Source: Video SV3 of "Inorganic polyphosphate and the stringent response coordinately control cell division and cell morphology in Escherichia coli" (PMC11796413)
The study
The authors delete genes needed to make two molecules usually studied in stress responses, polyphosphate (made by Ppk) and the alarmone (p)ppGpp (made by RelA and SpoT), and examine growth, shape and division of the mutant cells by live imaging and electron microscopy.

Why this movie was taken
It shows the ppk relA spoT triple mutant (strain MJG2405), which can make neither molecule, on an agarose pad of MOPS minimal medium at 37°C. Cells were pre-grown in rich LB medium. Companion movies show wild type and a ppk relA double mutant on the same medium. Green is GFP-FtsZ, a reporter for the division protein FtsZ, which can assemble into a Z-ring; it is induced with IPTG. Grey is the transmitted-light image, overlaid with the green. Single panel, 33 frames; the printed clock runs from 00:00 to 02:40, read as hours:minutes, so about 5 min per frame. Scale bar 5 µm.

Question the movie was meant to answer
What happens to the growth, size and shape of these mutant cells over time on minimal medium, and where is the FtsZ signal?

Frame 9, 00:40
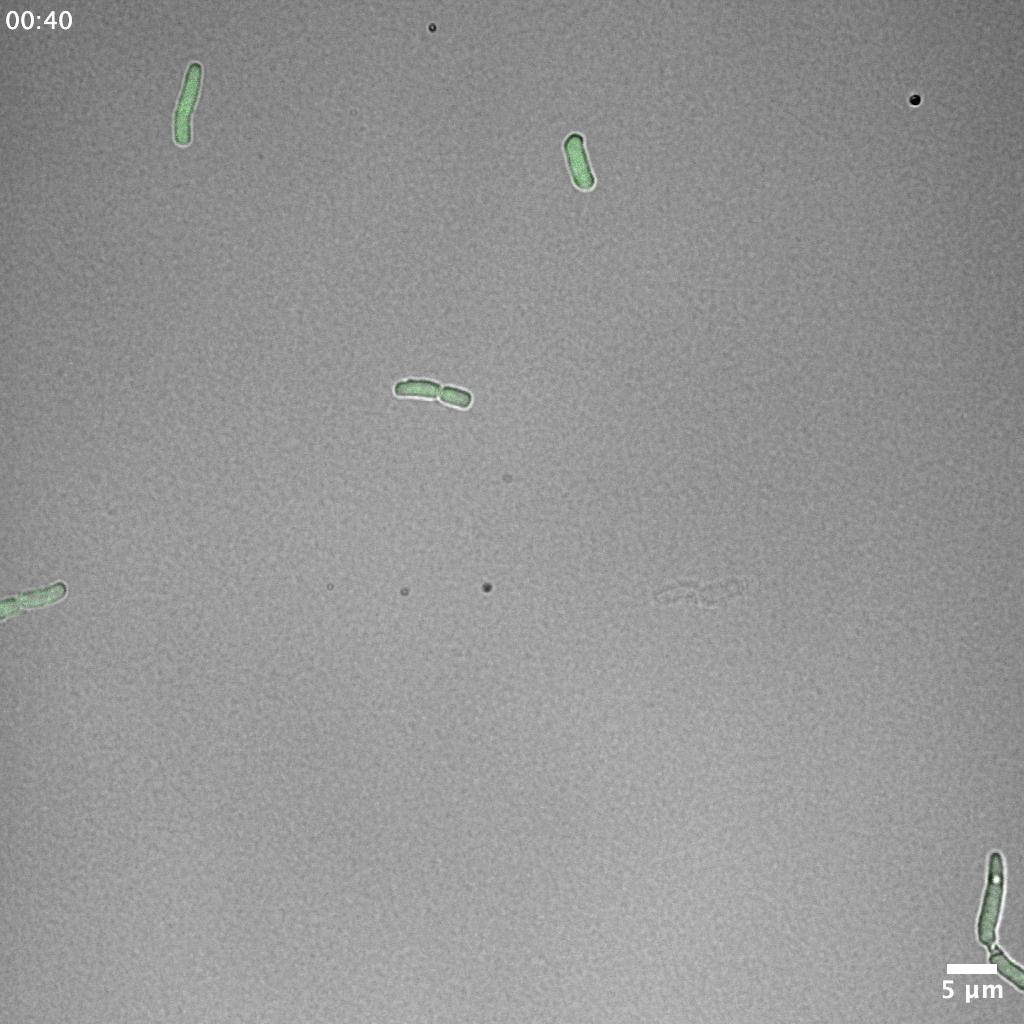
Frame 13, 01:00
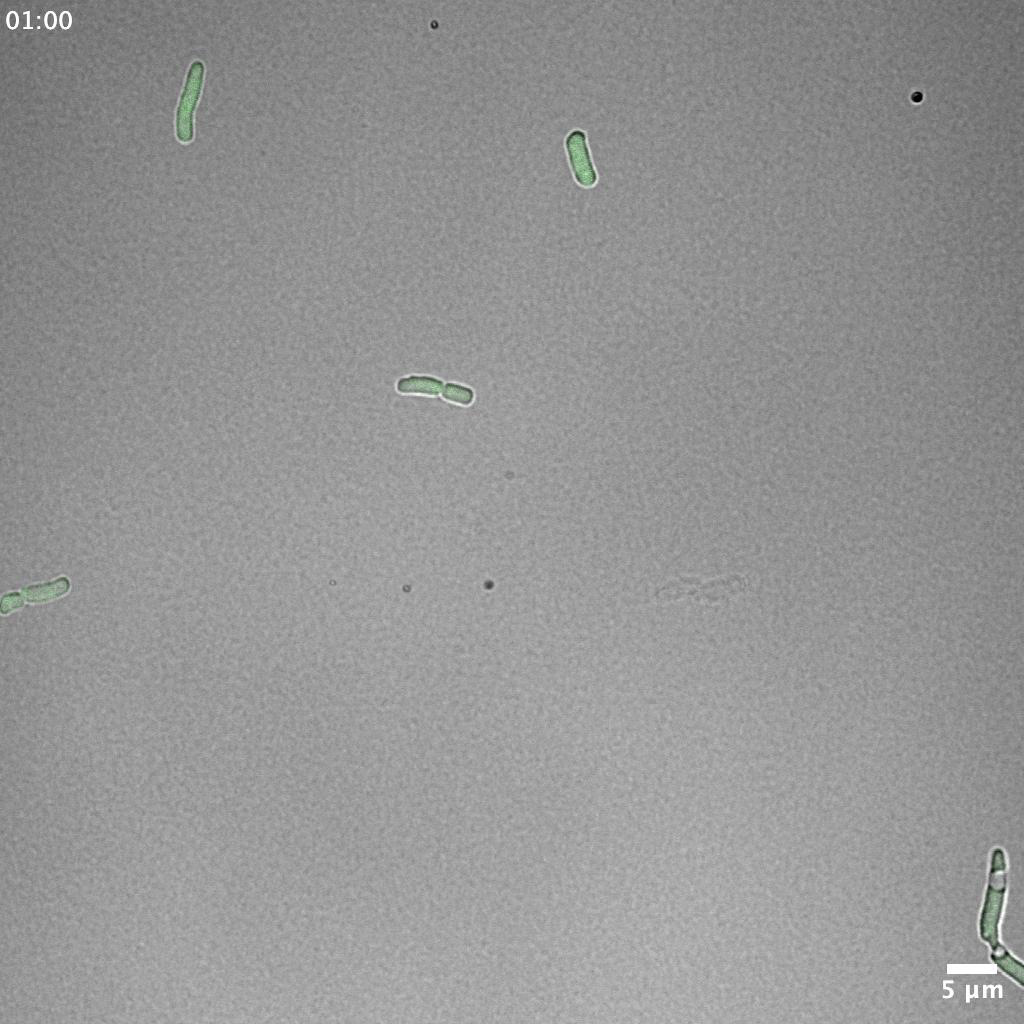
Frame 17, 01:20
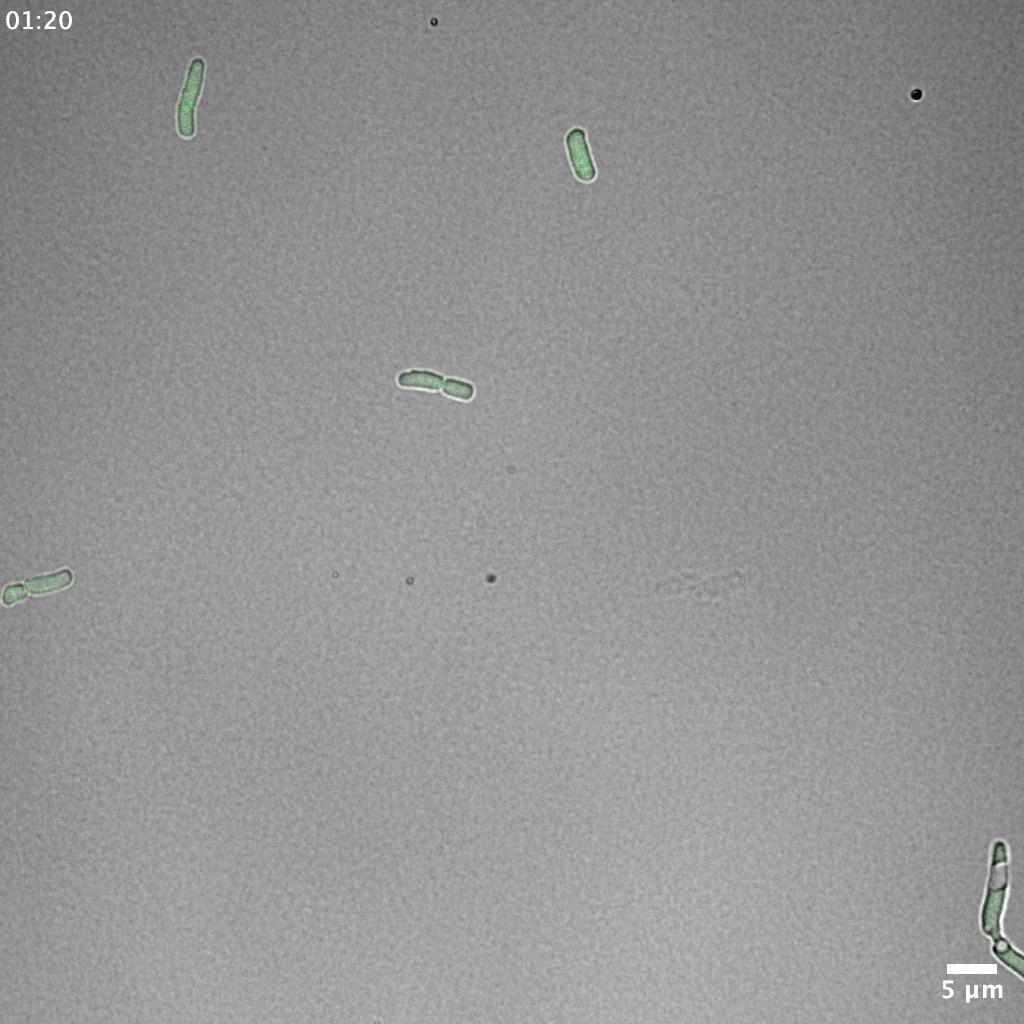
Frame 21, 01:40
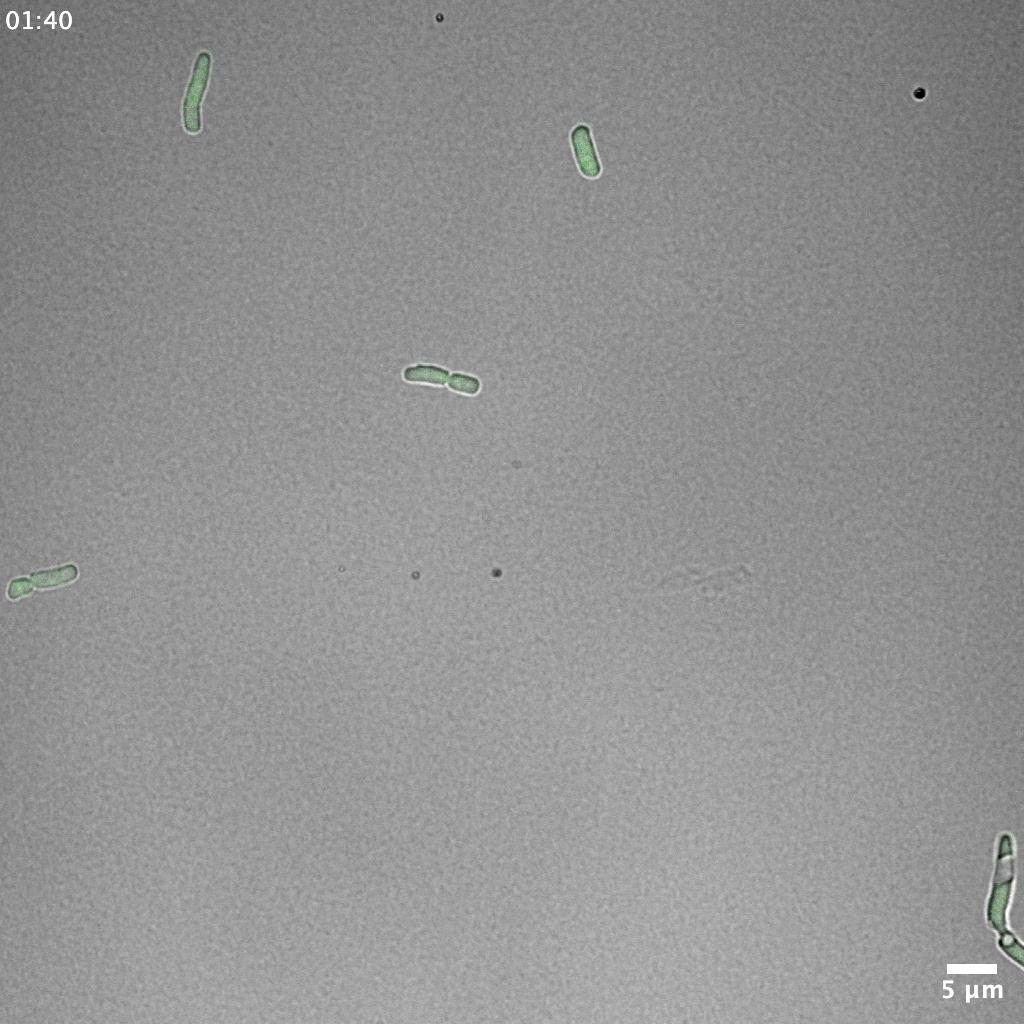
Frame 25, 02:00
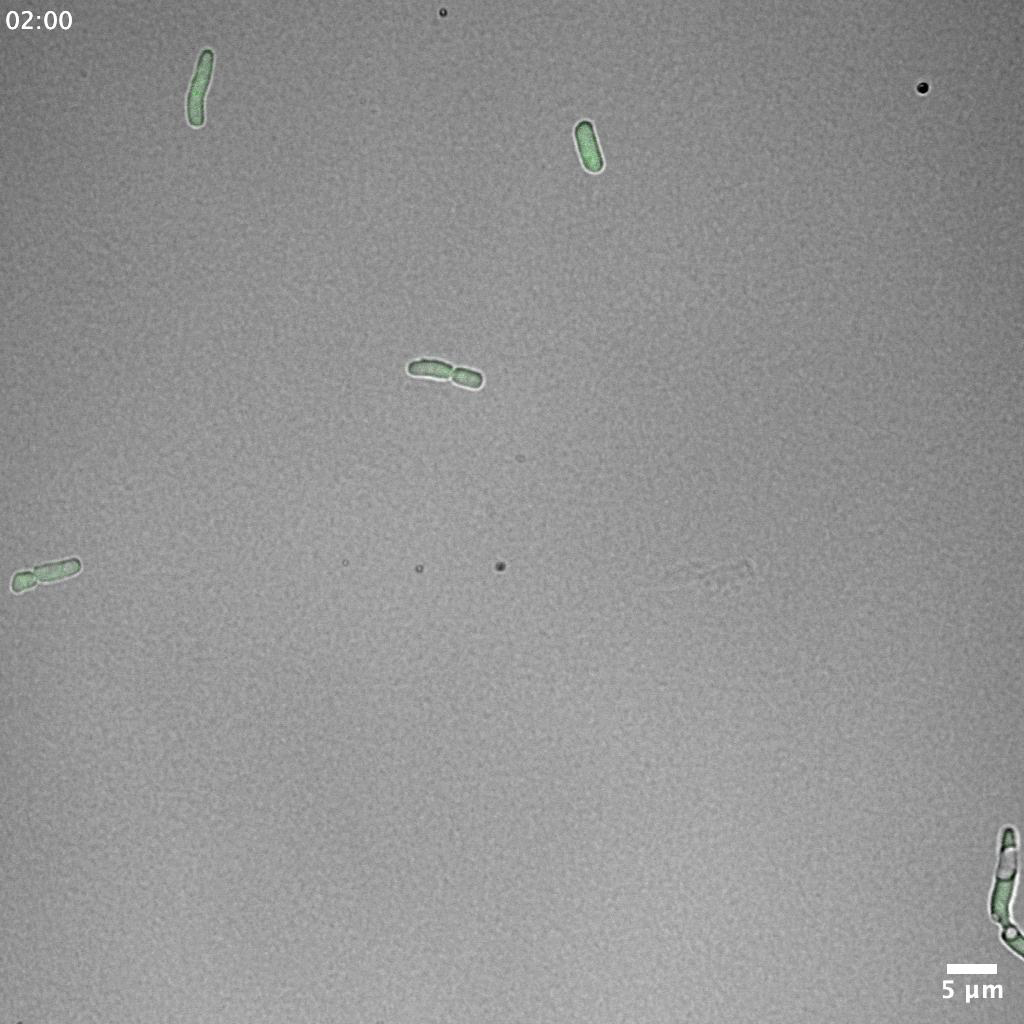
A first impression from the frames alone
A GFP-free compartment splits the cytoplasm into a polar cap and a main body without gross lysis. Seen: a spot at 00:40 becomes a pale zone spanning the cell width. It measures about 1.8 µm at 01:00, 2.5 µm at 01:20 and roughly 3 µm by 02:20, then stays steady. The outer outline and polar cap barely change, and both remnants keep GFP for two hours. Established: classic plasmolysis after an osmotic shift appears quickly, whereas this starts 40 min in, enlarges over tens of minutes and slows. Inference: the inner membrane probably retreats from the wall as the cytoplasm loses solutes and water, reaching a near balance. The gap lies inside the rod, so the cytoplasm may have been pinched in two without a septum, or the cap may remain joined by a thin tether. A vacuole-like membrane compartment is an alternative. The paper's electron microscopy could discriminate between these.

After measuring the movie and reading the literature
Shrinking cytoplasm opens gaps inside a starved bacterium
In one pair of mutant E. coli that cannot grow on minimal medium, clear gaps appeared within five minutes both inside one cell and at the unfinished division site, and the larger gap widened for about 90 minutes while the green cytoplasm beside it shrank and concentrated.

What cannot be tested comes first. This movie has no membrane, periplasm or wall marker, so what fills the gap, whether a thread still joins the two cytoplasms, and what started it are all inferred. The event is seen in 1 of 5 clearly imaged cells or pairs, and no second movie shows this mutant on this medium.

The triple mutant, lacking polyphosphate and (p)ppGpp, stops growing on a minimal-medium pad. In one joined pair the upper cell is evenly green until 00:35, with a bright GFP-FtsZ focus at the constriction. At 00:40 a bright spot appears inside it and soon becomes a clear zone across the whole width.

The zone grows from 2.3 µm at 01:00 to 4.0 µm at 02:15, then holds. The first reader's time course is right; the lengths are larger by my edges. The outline stays at 9.0-9.1 µm. The main cytoplasm draws back from 6.0 to 3.7 µm, and the cap also shrinks, by 23%. The body's green rises about 30% while four other cells or pairs fade by 21-34%. Summed GFP falls 32%, within or near the 31-49% of gap-free cells, so excess leakage is not seen.

The constriction loses its FtsZ focus and gains a void in the same 5-min step. This suggests a trigger at the division site, but evidence speaks against it: the cell seemed to shorten, concentrate and gain contrast before that step, and two other constricted pairs opened no comparable gap. Water loss that also disperses the ring fits at least as well.

The best explanation is local plasmolysis: the inner membrane leaves the wall and the cytoplasm condenses (about 75%). A vacuole-like compartment is less likely. Complete division of the cytoplasm is not shown. Delay alone does not set this apart from known condensation.

The phenomenon is known. The paper reports voids, condensation and plasmolysis in 20 of 1794 mutant cells; Fig. 6A shows a full-width gap between condensed cytoplasms, and Figs 6C, 8, 9 and S13-S15 show related spaces. For this movie it reports only shrinkage. Figures 4, 5 and 7 were read as captions only. Wong et al. describe the same appearance after antibiotics and show with markers that the light regions are enlarged periplasm. A paper on cytoplasm shrinkage in starvation could not be opened.

Wild type and ppk relA grow without gaps on this medium; two LB movies of the triple mutant gave no clear example in sampled frames. What is left is one well-timed example in which GFP is retained for two hours, unlike Fig. 8A.

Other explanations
1. Membrane-bound compartment inside the cytoplasm (vacuole-like): about 12%. For: Fig. S14C shows a membrane-ringed void within cytoplasm, and frame 9 starts as a round central spot. Against: full width by frame 13 with no green rim in the blocky colour. S14 sections could be oblique cuts through periplasmic pockets (inference). Deciding test, a membrane or periplasmic marker, not available.
2. Ordinary osmotic plasmolysis from transfer or pad drying as sole cause: about 10%. For: same appearance. Against: gap 40 min into imaging; other cells in SV3 shrink without such a gap. Wild type and ppk relA grow on MOPS, but on other pads. Pad osmolarity is unknown; slow drying may contribute.
3. Leak of cytoplasm through a perforated envelope, the paper's reading of Fig. 8A: about 8%. For: summed GFP does fall 32%. Against: it falls 31-49% in cells with no gap, and body concentration rises. Leakage of small solutes is not excluded and merges with the main reading.
4. Septum or minicell formation: under 5%. Against: no ring at the gap site before onset and no wall constriction.
5. Storage granule or focus artefact: under 3%. Against: micrometre growth with receding cytoplasm, no simultaneous change in other cells.
(These overlap in part and need not sum to 100%.)

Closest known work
Nearest opened: PMC8055701 (Wong 2021, passages). Same: E. coli cytoplasm fragments into dark and light regions, onset tens of minutes to hours after exposure, fluorescence concentrates; markers show inner-membrane retraction and enlarged periplasm. Differs: antibiotics; portions turn light over about 1 min, while this gap enlarges for about 90 min; about 90% of condensed cells later lyse, none seen here within 2 h (one cell).
PMC11796413 (source, opened): same strain, voids, plasmolysis, a full-width TEM gap. Differs: static or LB examples; its live example in Fig. 8A loses GFP within 30 min.
PMC9728487 (passages): says bacteria reach plasmolysis in starvation; cites PMC8214708 (Shi 2021, 'Starvation induces shrinkage of the bacterial cytoplasm'), which could not be opened and may already contain the same picture.
PMC8386018 (abstract only): plasmolysis at the cell tip in mlaE and nlpI mutants.
Left as new: one time course of a full-width gap in this mutant on minimal medium, with GFP retained, and its coincidence with loss of the ring focus.

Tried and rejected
Focus jump or spliced frames: rejected. GFP-free look from bleaching: rejected, since the adjacent body brightens while other cells fade. Misplaced crops of other cells in checks are not used; redone in a check. Frame 3 failed at tip detection and is ignored; before frame 10 the 'gap' columns in a check have no true edge. Cap-body continuity: G-R is too coarse. Ring focus in the other constricted pairs was not measured. Abrupt division-site trigger: downgraded after weighing the pre-frame-9 drift and the gap-free constricted pairs. Searches found nothing closer that could be opened.

